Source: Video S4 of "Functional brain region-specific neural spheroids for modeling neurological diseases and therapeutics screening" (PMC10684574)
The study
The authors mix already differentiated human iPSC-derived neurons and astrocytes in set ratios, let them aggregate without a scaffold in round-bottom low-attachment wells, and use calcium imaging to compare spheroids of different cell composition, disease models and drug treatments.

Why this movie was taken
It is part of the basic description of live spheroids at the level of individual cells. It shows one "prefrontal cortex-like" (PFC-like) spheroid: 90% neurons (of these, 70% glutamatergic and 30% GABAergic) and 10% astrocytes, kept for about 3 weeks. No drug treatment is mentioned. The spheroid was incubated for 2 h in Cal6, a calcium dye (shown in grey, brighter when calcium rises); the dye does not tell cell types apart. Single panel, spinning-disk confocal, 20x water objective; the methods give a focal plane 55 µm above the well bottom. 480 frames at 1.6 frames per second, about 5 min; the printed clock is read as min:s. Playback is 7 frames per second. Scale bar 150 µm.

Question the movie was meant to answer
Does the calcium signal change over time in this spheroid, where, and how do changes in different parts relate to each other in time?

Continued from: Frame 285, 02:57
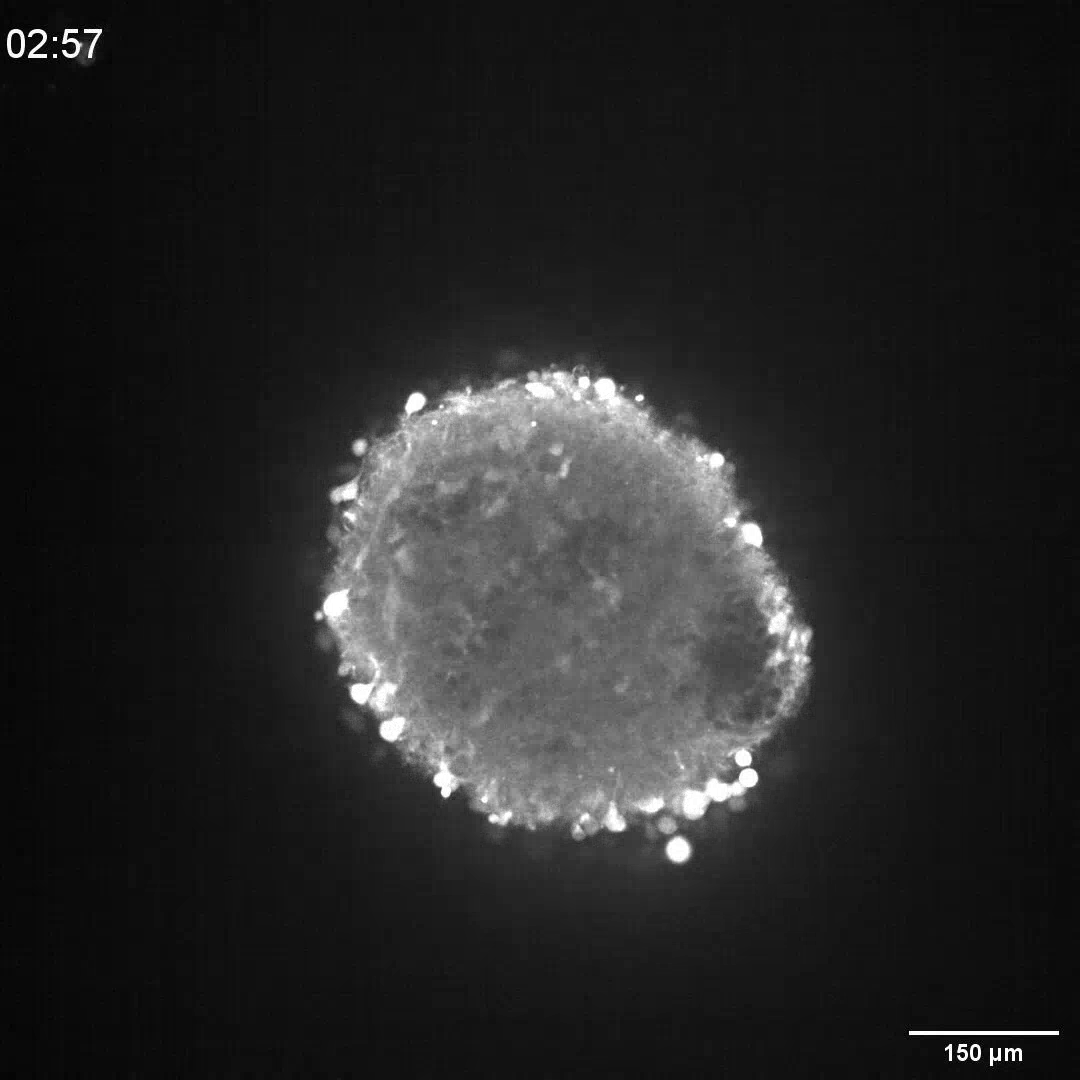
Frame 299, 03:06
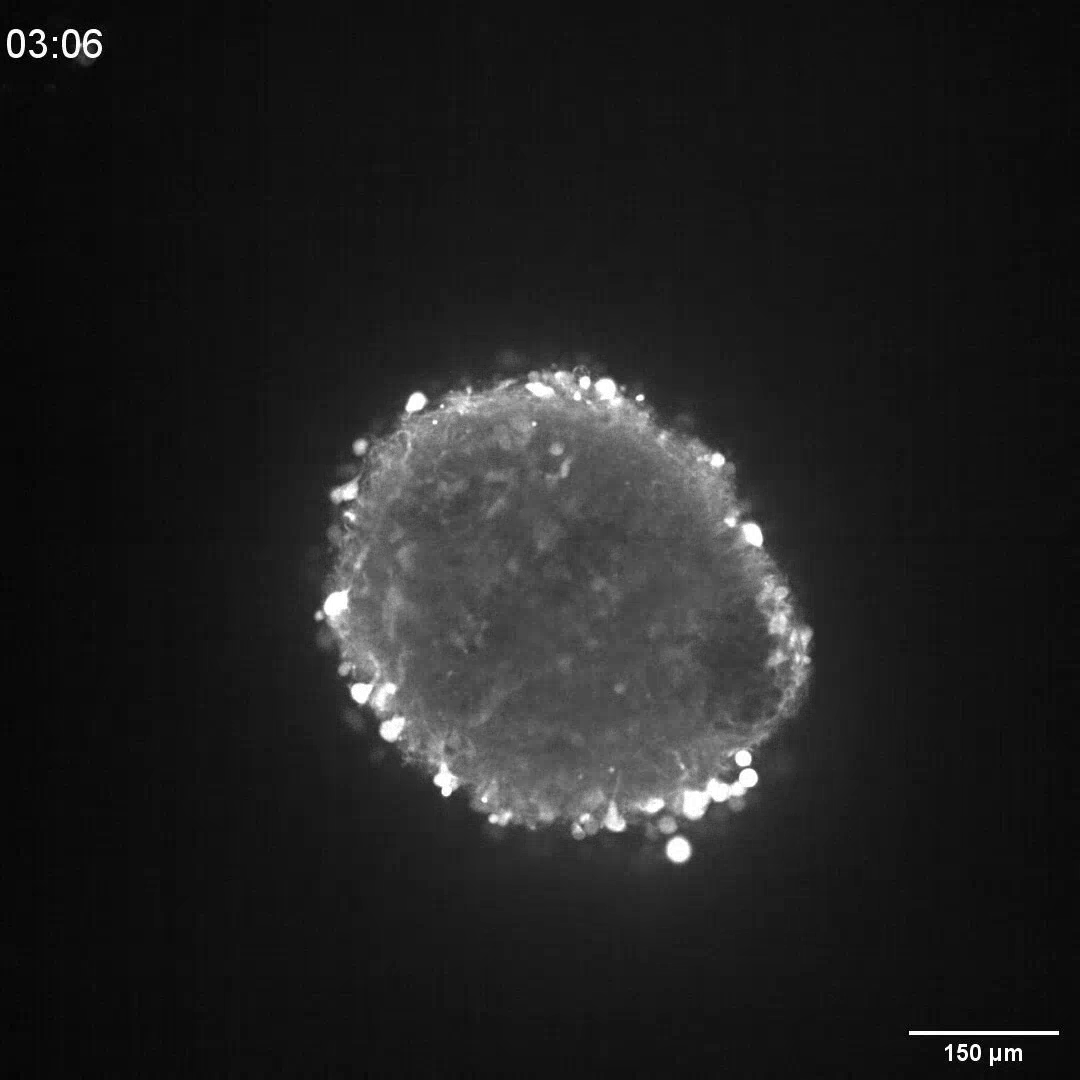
The network clears the 02:57 burst, fires once more, and returns to its low state. Calcium drains across core and margin to a low by 03:00 to 03:01, is halfway up at 03:01, peaks at 03:02, then falls through 03:04 to a low at 03:06. The new peak comes about 4.5 to 5 seconds after the last and reaches the same height, so one ordinary burst, with no second volley, explains the whole sequence.

At the halfway moment the interior is again further along its rise than the margin. The order repeats from burst to burst, which supports an interior start, with a lag of only tens of milliseconds.

The triangular interior cell brightens strongly from the 02:57 burst onward, is clearest near 02:59, and still exceeds its surroundings at 03:01, outlasting the shared signal. Prolonged firing in that cell or slower calcium clearance could account for the tail.

At the lows, interior somata stand out again from the fading neurite haze, and the flank pocket contrasts less. The round surface cells remain steadily bright.

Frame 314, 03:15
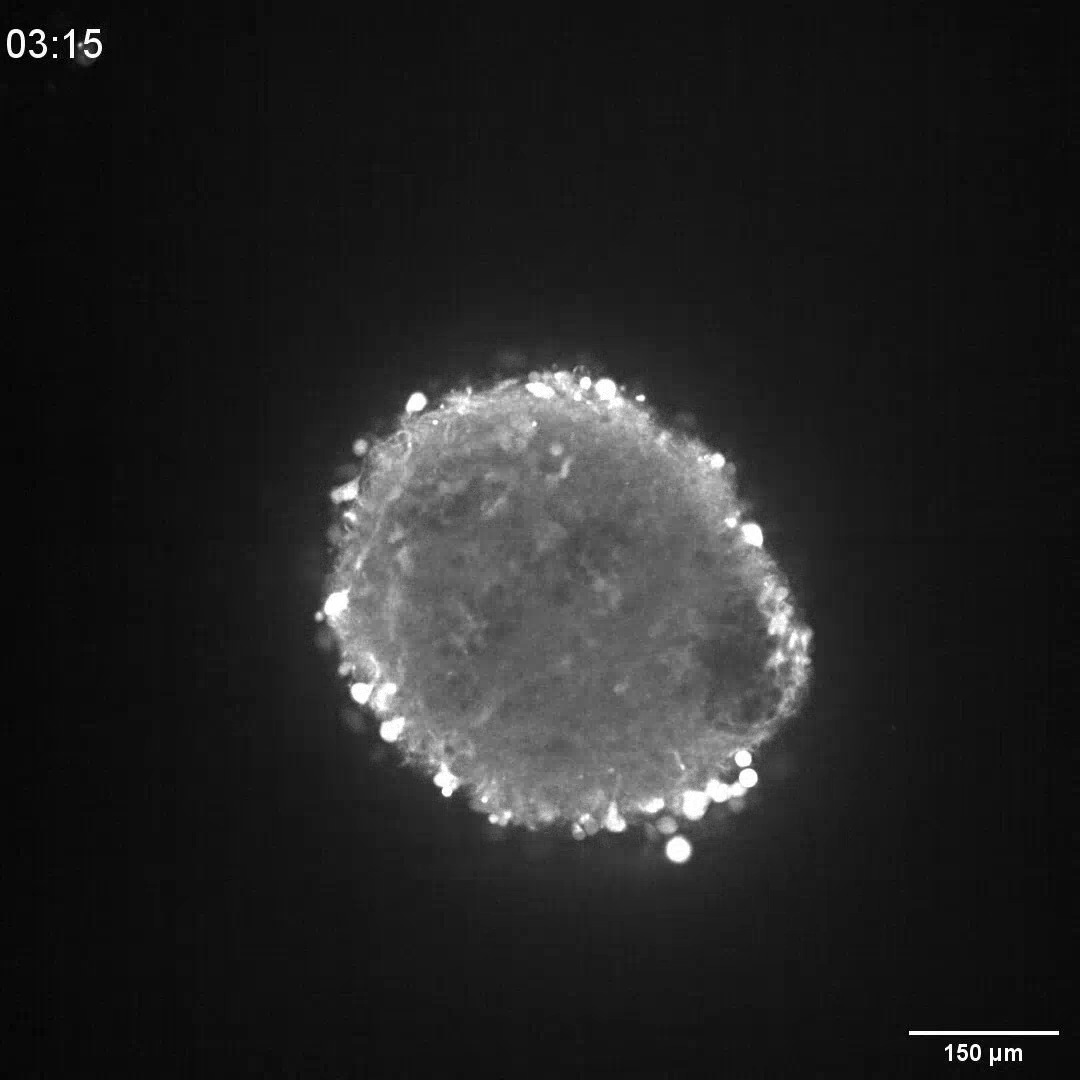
The network continues its even run of spheroid-wide bursts: calcium rises across core and margin at about 03:06 to 03:07, 03:11 and 03:15, and clears around 03:10 and 03:15. The spacing is about 4.5 seconds, as in the previous minutes. This evenness suggests that firing and recovery are balanced, with each burst probably using up about as much releasable glutamate or excitability as the following pause restores.

The cycle again has a fast start and a slower end: calcium is low at 03:06 and at its peak about half a second later, whereas it drains stepwise from 03:11 to a low just before 03:15. The shared ignition still looks synaptic and faster than the sampling.

The triangular interior cell makes a modest extra rise with the 03:11 burst and fades over the next few seconds, while it adds little at 03:07. The star-shaped group and elongated cells keep much the same brightness through these cycles. The flank pocket responds little, and the round surface cells stay bright.

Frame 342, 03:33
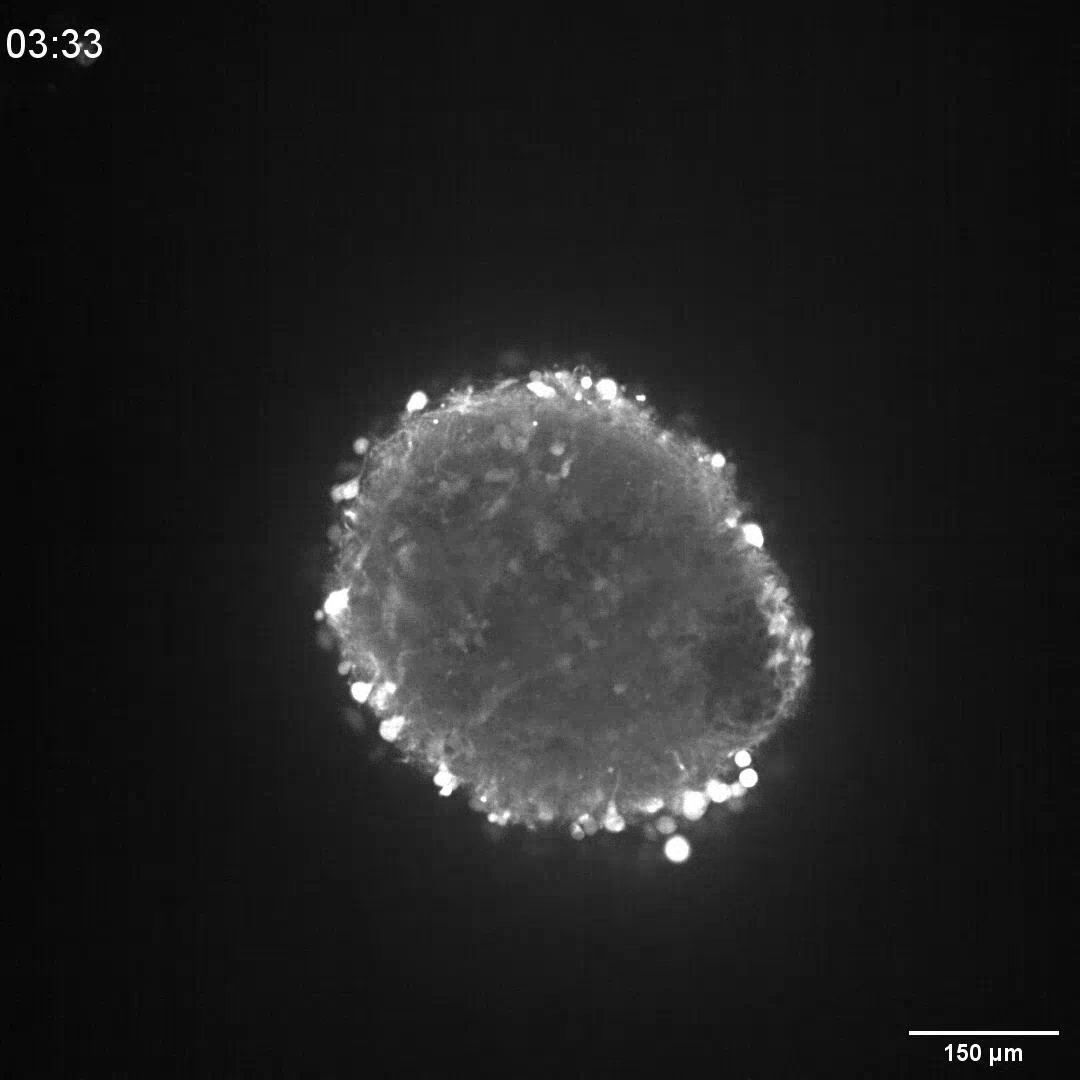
The network keeps bursting as a unit. After the burst at 03:15 to 03:16 it fires three more, near 03:20, 03:25 and 03:29, and is low again at 03:33. Intervals are 4.3 to 4.5 seconds, among the shortest of the recording so far, and calcium still clears before each burst. The network therefore re-ignites slightly sooner, perhaps from a small gain in excitability, but its rhythm stays even.

All three rises are caught partway up, and in each the interior is ahead of the margin. A consistent order over repeated bursts suggests a preferred starting region inside the spheroid, although a slower rise in the margin cannot be excluded.

The triangular interior cell responds strongly to the 03:29 burst and stays above its surroundings for about four seconds, with no such response to the two before it. In the troughs, a thin strand in the lower interior stands out along with the star-shaped group. It is probably a neurite bundle or long process holding more dye than the surrounding mesh. The flank pocket still responds weakly, and the round surface cells show no transients.

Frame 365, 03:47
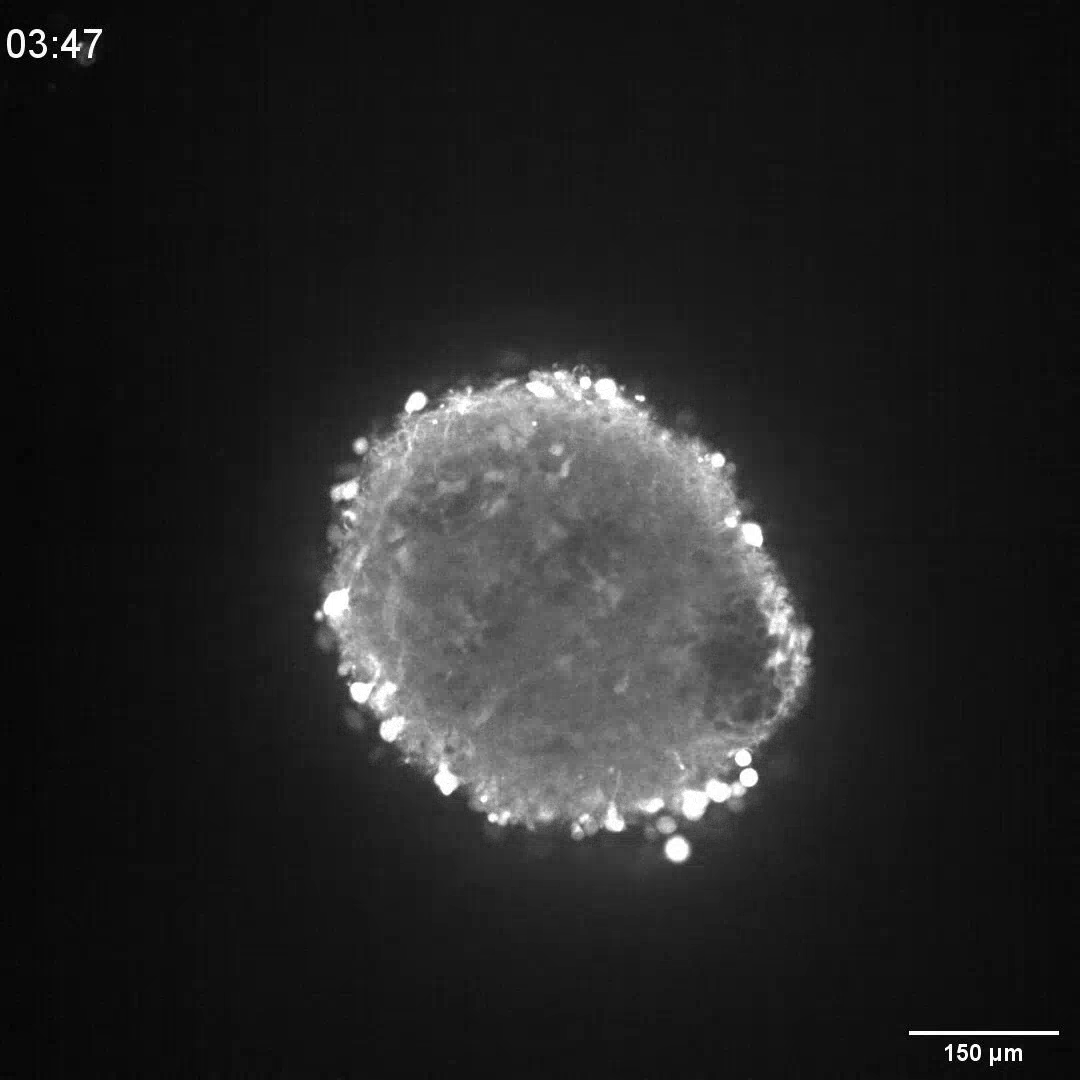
The network keeps cycling between shared bursts and recovery. It fires near 03:33, 03:38, 03:43 and 03:47, each time from a cleared low and at intervals of about 4.6 seconds, so re-ignition still waits on the same recovery of synapses and membrane currents. The signal at 03:35 is the decay of the 03:33 burst.

A small cluster of cell profiles near the centre behaves differently from the star-shaped group. It becomes brighter relative to its surroundings at each burst, when the star-shaped group largely sinks into the neurite glow, and dims again in each trough. Its cells therefore raise calcium along with the bursts, by more than the material around them, as well-loaded active neurons would.

A round interior cell near the triangular one starts to dim after about 03:38. Falling resting calcium, a loss of dye, or a slow move out of focus could cause this. The flank pocket again responds weakly, and the round surface cells show no transients.

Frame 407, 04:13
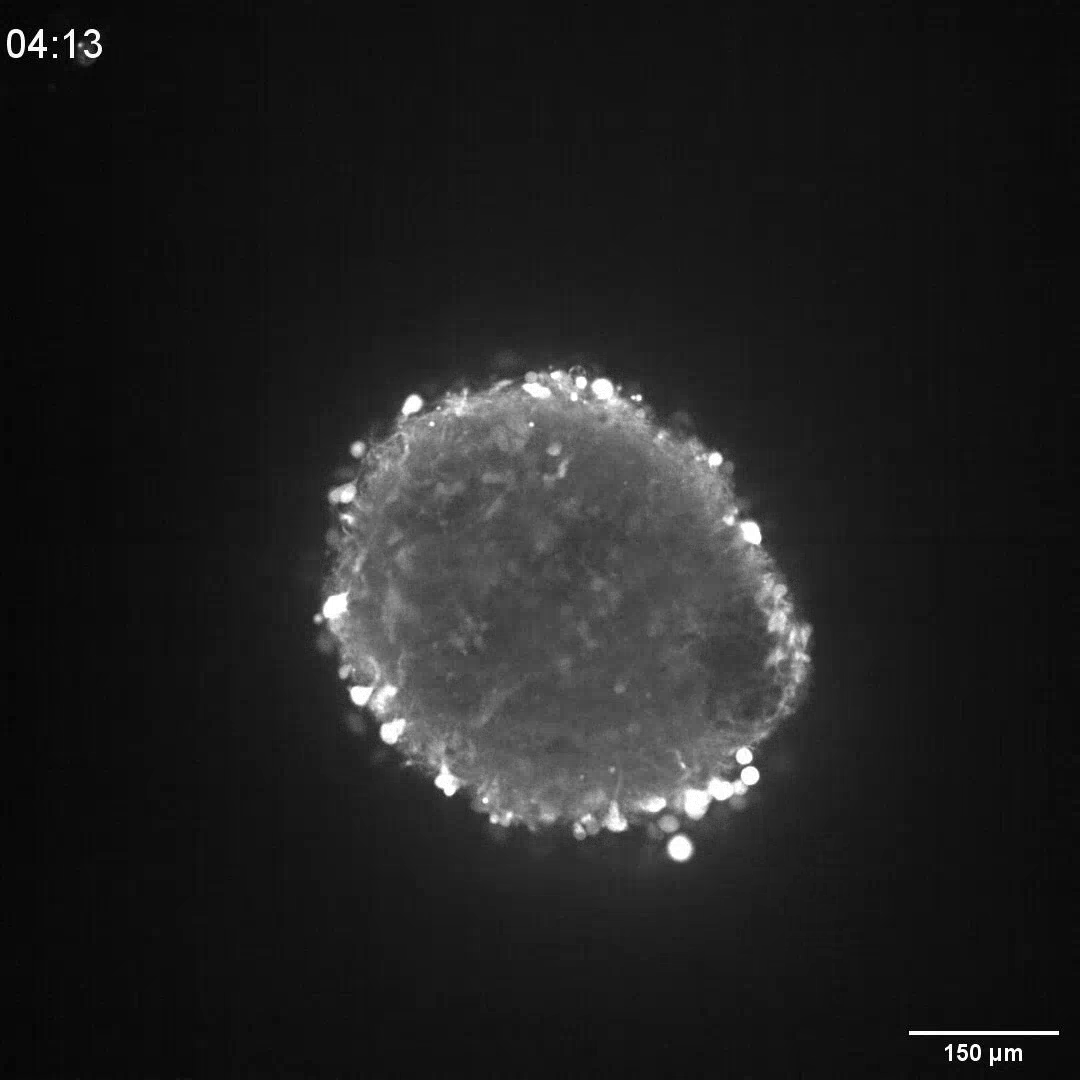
The network fires five more full bursts, near 03:51, 03:56, 04:00, 04:05 and 04:10, and the low at 04:13 is the ordinary trough after the last. Calcium returns to its resting level between all of them and the intervals stay at 4.3 to 4.6 seconds, so neither a sustained rise nor a pause occurs. Recovery continues to keep pace with firing.

The triangular interior cell responds strongly to the 03:51 burst and fades over several seconds, with little extra at the following four. The round cell near it goes on dimming, and by 04:13 barely exceeds its surroundings.

Beneath the margin beside the upper pole, the diffuse patch that swelled around 01:53 brightens again, highest near 04:00, and fades by about 04:13. A slow calcium rise in an astrocyte or a group of processes could do this. Some rim structures shift slightly at about the same time, so a focus change remains possible.

As the neurite signal clears, the star-shaped group and lower strand stand out again. The flank pocket contrasts less at the low, and the round surface cells stay bright.

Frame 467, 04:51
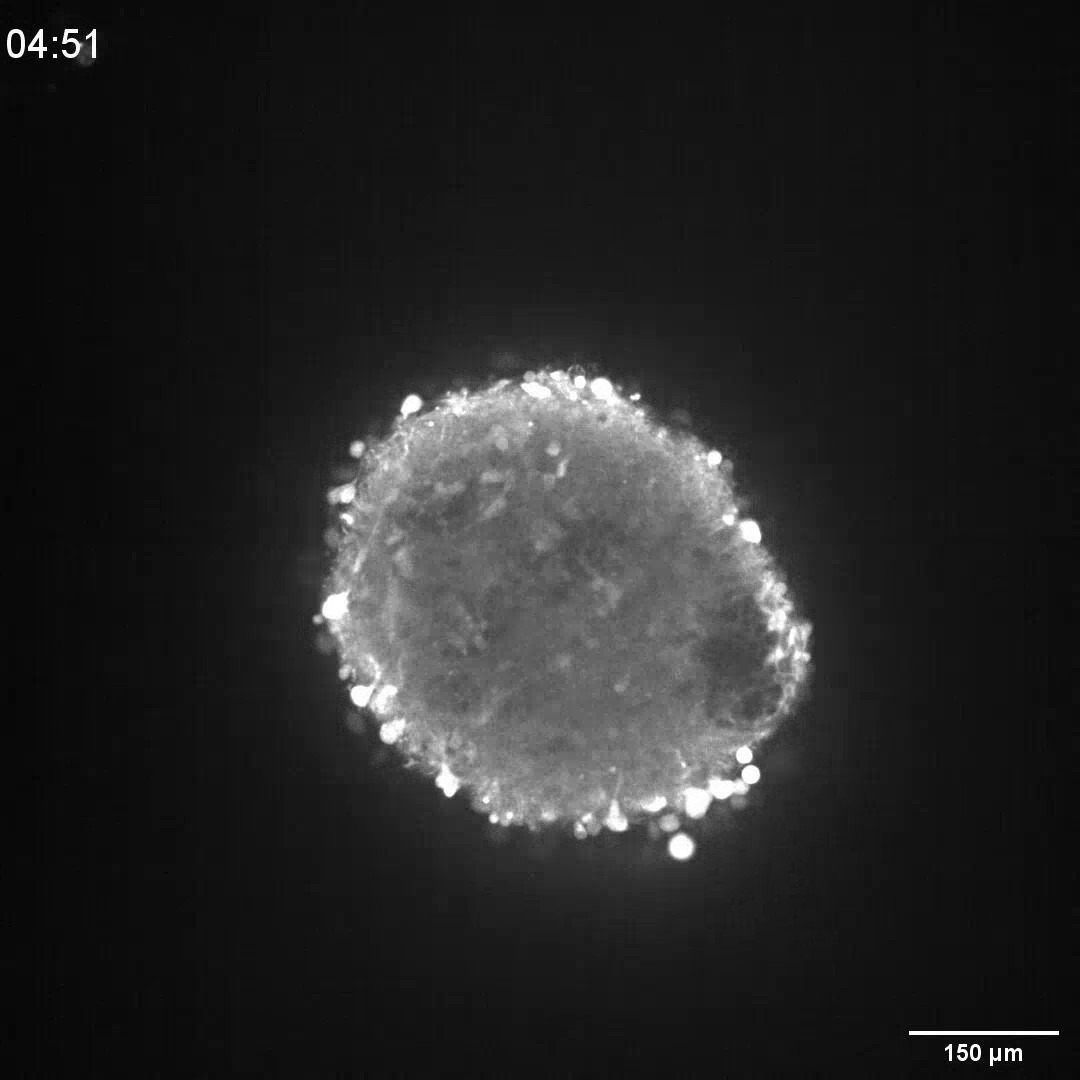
The network fires nine more spheroid-wide bursts between 04:13 and 04:51, at intervals of about 4.5 to 4.7 seconds and with nearly constant height. It begins again at 04:14, directly after the trough at 04:13, and the last burst is at its peak at 04:51. Glutamate release and recovery evidently remain balanced enough to sustain whole-spheroid firing without visible exhaustion.

The triangular interior cell responds beyond its surroundings with the bursts at 04:37 and 04:46, and slightly at 04:28. It continues to join only a minority of bursts in this way.

At 04:51 the star-shaped group partly sinks into the neurite glow, but the elongated cells inward from the upper pole stay distinct. They border a patch of small dark profiles, probably weakly loaded or responding cell bodies, and brighten more than that patch during bursts. The central cluster also stands out more at 04:51 than in the troughs, which supports its cells joining the bursts. The flank pocket again responds weakly, and the surface cells stay bright.

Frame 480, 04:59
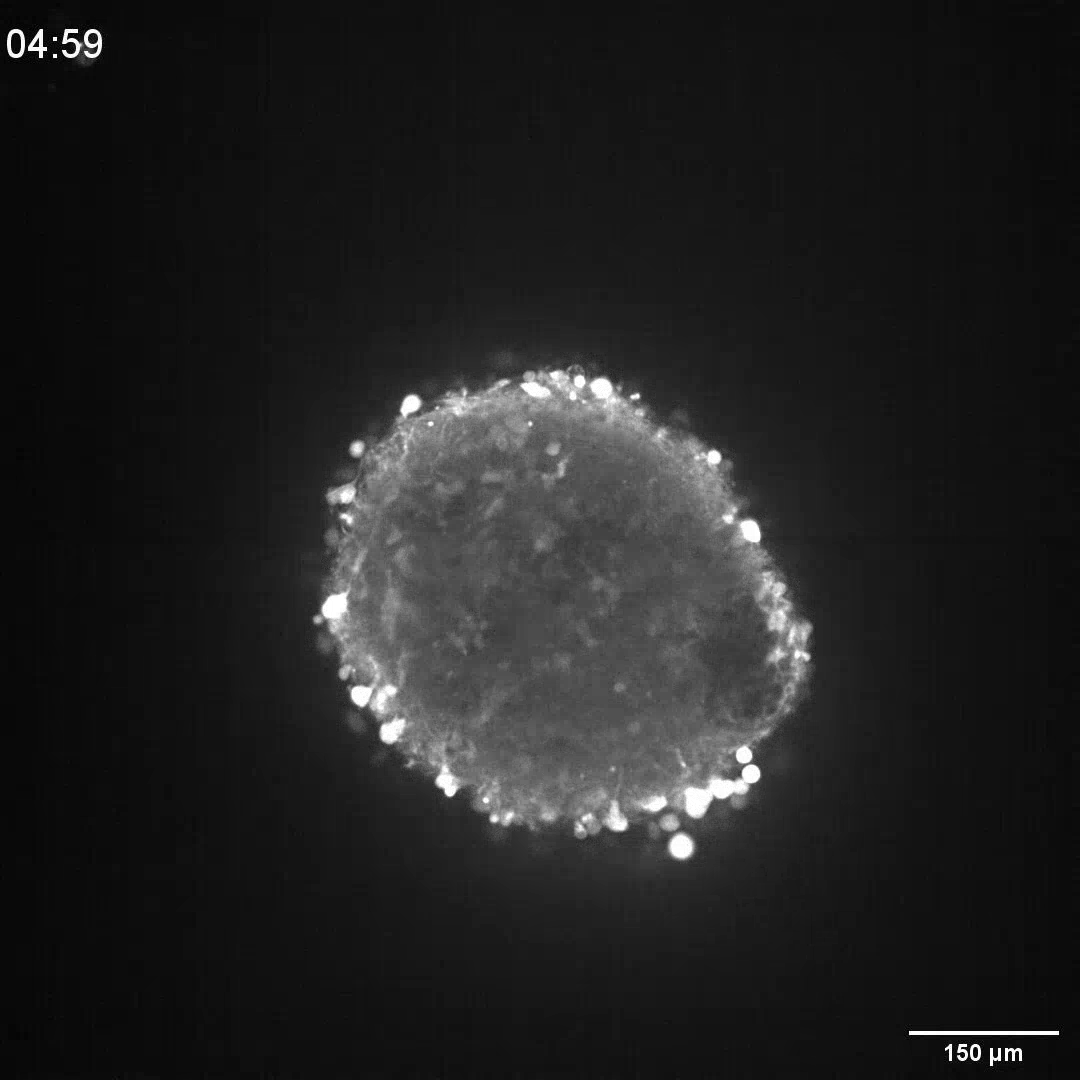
The network closes the recording with one more full burst. Calcium drains across core and margin from 04:51 through 04:53 to a low by 04:55, jumps throughout to a peak as high as the earlier ones at 04:55 to 04:56, then fades through 04:58 to a low at 04:59. The interval is about 4.5 seconds, a little shorter than the 4.9 seconds of the opening, and peak height has not declined. Synaptic and membrane recovery has therefore kept pace with firing for five minutes, although the signal cannot report how many spikes each burst contains.

Core and margin again change together within the sampling, so the spheroid acts as one coupled network. The rounded upper-pole cells are still distinct at the final low, as they were at the start. Steady dye brightness explains the group as a whole, apart from the one member that rose slowly around 01:57, the best candidate here for an astrocyte-like event. The flank pocket still responds weakly, and the surface cells stay bright.

